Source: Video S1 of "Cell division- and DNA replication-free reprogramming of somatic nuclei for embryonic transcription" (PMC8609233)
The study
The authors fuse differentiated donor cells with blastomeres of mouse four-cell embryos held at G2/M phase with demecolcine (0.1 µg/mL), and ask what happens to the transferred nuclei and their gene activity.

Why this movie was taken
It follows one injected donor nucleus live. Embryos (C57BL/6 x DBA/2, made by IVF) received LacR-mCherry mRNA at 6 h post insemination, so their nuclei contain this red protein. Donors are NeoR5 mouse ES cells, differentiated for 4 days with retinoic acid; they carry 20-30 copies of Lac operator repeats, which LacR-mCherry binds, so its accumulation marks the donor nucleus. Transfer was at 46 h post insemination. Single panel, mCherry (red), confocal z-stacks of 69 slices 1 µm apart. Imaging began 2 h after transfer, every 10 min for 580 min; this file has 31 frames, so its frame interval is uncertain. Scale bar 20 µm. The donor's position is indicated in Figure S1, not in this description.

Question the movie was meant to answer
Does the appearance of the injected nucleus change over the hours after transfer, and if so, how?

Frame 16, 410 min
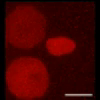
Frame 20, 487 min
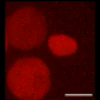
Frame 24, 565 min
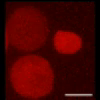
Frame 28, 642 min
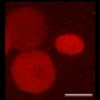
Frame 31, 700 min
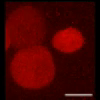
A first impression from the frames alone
Donor swelling starts only after a long lag and then proceeds in two episodes. Seen: the outline stays near 20 by 13 µm until about 352 min although LacR-mCherry is already inside at 120 min. It then grows to about 565 min, narrows near 603 min, and grows again to about 23 by 18 µm at 700 min. Inference: import competence alone does not trigger swelling, so a second event (lamina exchange, chromatin loosening or a host cell-cycle change) may be rate-limiting. The lag and the LacR upturn fall close together, which suggests a common switch. Swelling before 2 h is unseen, and rotation affects the outline.

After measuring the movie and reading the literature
Transferred nucleus swells; the lag and steps are unproven
In one filmed mouse four-cell embryo, a transferred body-cell nucleus showed little change in outline for about two hours and then enlarged, but neither a true lag nor two separate growth steps can be established from this flat view.

This is one donor nucleus in one movie, seen in two dimensions. It enlarges. Whether it first waits, and whether it grows in two steps, cannot be established, and the tests that bear on both came out weak.

The movie's timing must be corrected. Fig. S1C shows this nucleus at six times. Donor position and outline in its first four panels fit frames 1, 10-12, 21 and 31 (4 of 4). The movie therefore covers 300 min at 10 min per frame, ending 7 h after transfer, and the plateau ends about 4 h after transfer, not 6 h. The 20 µm bar is probably 10 µm, as in Fig. S1C.

Donor outline averages 53 µm2 over frames 3-13, without significant slope, and 74.5 µm2 over frames 29-31. The upper host nucleus keeps its diameter, so threshold or bleaching does not explain the growth. A flat-then-rising course is not significantly better than a straight line when all frames are kept (p=0.07, or 0.21 from frame 3). It becomes so only when frames 26-28 are removed after the fact (p=0.006). The nucleus also turns and changes from teardrop to oval during the first rise. The paper reports slight enlargement already at 2 h, so a lag would be a pause, not a delayed start.

The second episode depends on the dip. Area falls 13% in one interval and returns in another, three frames later, with the long axis nearly unchanged. The fall coincides with the largest jump of the lower host and the second largest of the upper (of 21). But over all 21 intervals host movement does not predict donor area (rho 0.04, p=0.87), and the return has only ordinary movement. A change of view remains the likeliest reading, at 65%, but it is inferred and real shape change is not excluded.

A common switch with LacR is not supported. Raw donor brightness reverses near frame 13, but host brightness stops its steep fall at about the same time. Donor brightness relative to either host rises throughout, with no detectable slope change at frame 13. Different bleaching in hosts and donor is not excluded. Lamina exchange, chromatin loosening and import were not tested.

The source paper already reports gradual swelling and discusses scarce decondensing factors and nuclear actin. I found no size curve there, and no matching four-cell time course in eight searches. What is left as new is a possible pause in one nucleus. Volumes from the original 69-slice stacks, in more donors, would settle it.

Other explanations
1. Real lag with a rate-limiting second event (reader). For: frames 3-13 flat; p=0.006 without frames 26-28. Against: p=0.07-0.21 with them; in-plane turning and a teardrop-to-oval change during frames 16-21 may hide or mimic growth; the paper reports donors already slightly enlarged at 2 h, so at most a pause. No lamina, chromatin or import test exists here. About 25%.
2. Common switch for LacR and size. Against: donor/host ratio rises before and after frame 13 with no detectable change of slope: +0.018 +/- 0.047 per 100 min (lower host), -0.060 +/- 0.057 (upper). For: raw donor signal does reverse at frame 13 and the donor mean-times-area falls to 0.69 then rises to 1.20, but the host decline flattens at about the same time. Hosts may bleach differently. About 10%.
3. Two true swelling episodes. For: the rotation test was negative, so this is not excluded. Against: abrupt reversible jumps, unchanged long axis. About 20%.
4. Threshold, focus or brightness artefact for the whole rise. Against: three thresholds agree; host size constant. Under 5%.
5. Rotation only, no swelling. Against: at 24 h donors match hosts. The 400-500 min panels look larger by eye but are tilted and were not segmented. About 5%.

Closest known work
PMC8609233 (source, opened): the nearest; same nucleus, gradual swelling reported. Left as new: only a possible 2 h pause in one donor, plus corrections of time and scale.
PMC4156308 (opened, passages): mouse nuclei in Xenopus oocytes load oocyte factors in steps, over 80% strongly bound by B4 within 24 h. Same idea of ordered remodelling without division; different host; no swelling curve in the passages returned.
PMC2877800 and PMC4114836 (opened by keyword): somatic nuclei in oocytes; no swelling time course in the passages returned.
PMC9377710 (abstract only): nuclear actin and lamin A shape nuclei in egg extract. PMC6393519 (abstract only): egg lamin B3 enters somatic nuclei.
Eight searches found no live size curve of a somatic nucleus in a four-cell blastomere; this is limited to open-access titles and abstracts. Byrne 2003, Baarlink 2017 and Okuno 2020 are cited by the source and were not opened.

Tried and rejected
- Host movement as a general predictor of donor area: no relation. It weakens my rotation reading, lowered from 80% to 65%.
- First report called the 25-26 host step the largest; it is so for the lower host but 2nd for the upper.
- First host segmentation merged the hosts late on; replaced by fitted ellipses.
- Prolate volume (about 1.95x at the end) not relied on: depth unknown, and it falls from 1.68 to 1.27 between frames 25 and 26.
- Integrated donor signal in checks used the wrong column; corrected in a check.
- Pixel registration to Fig. S1C was impossible (figure not in the sandbox); bounding boxes read by eye were used.

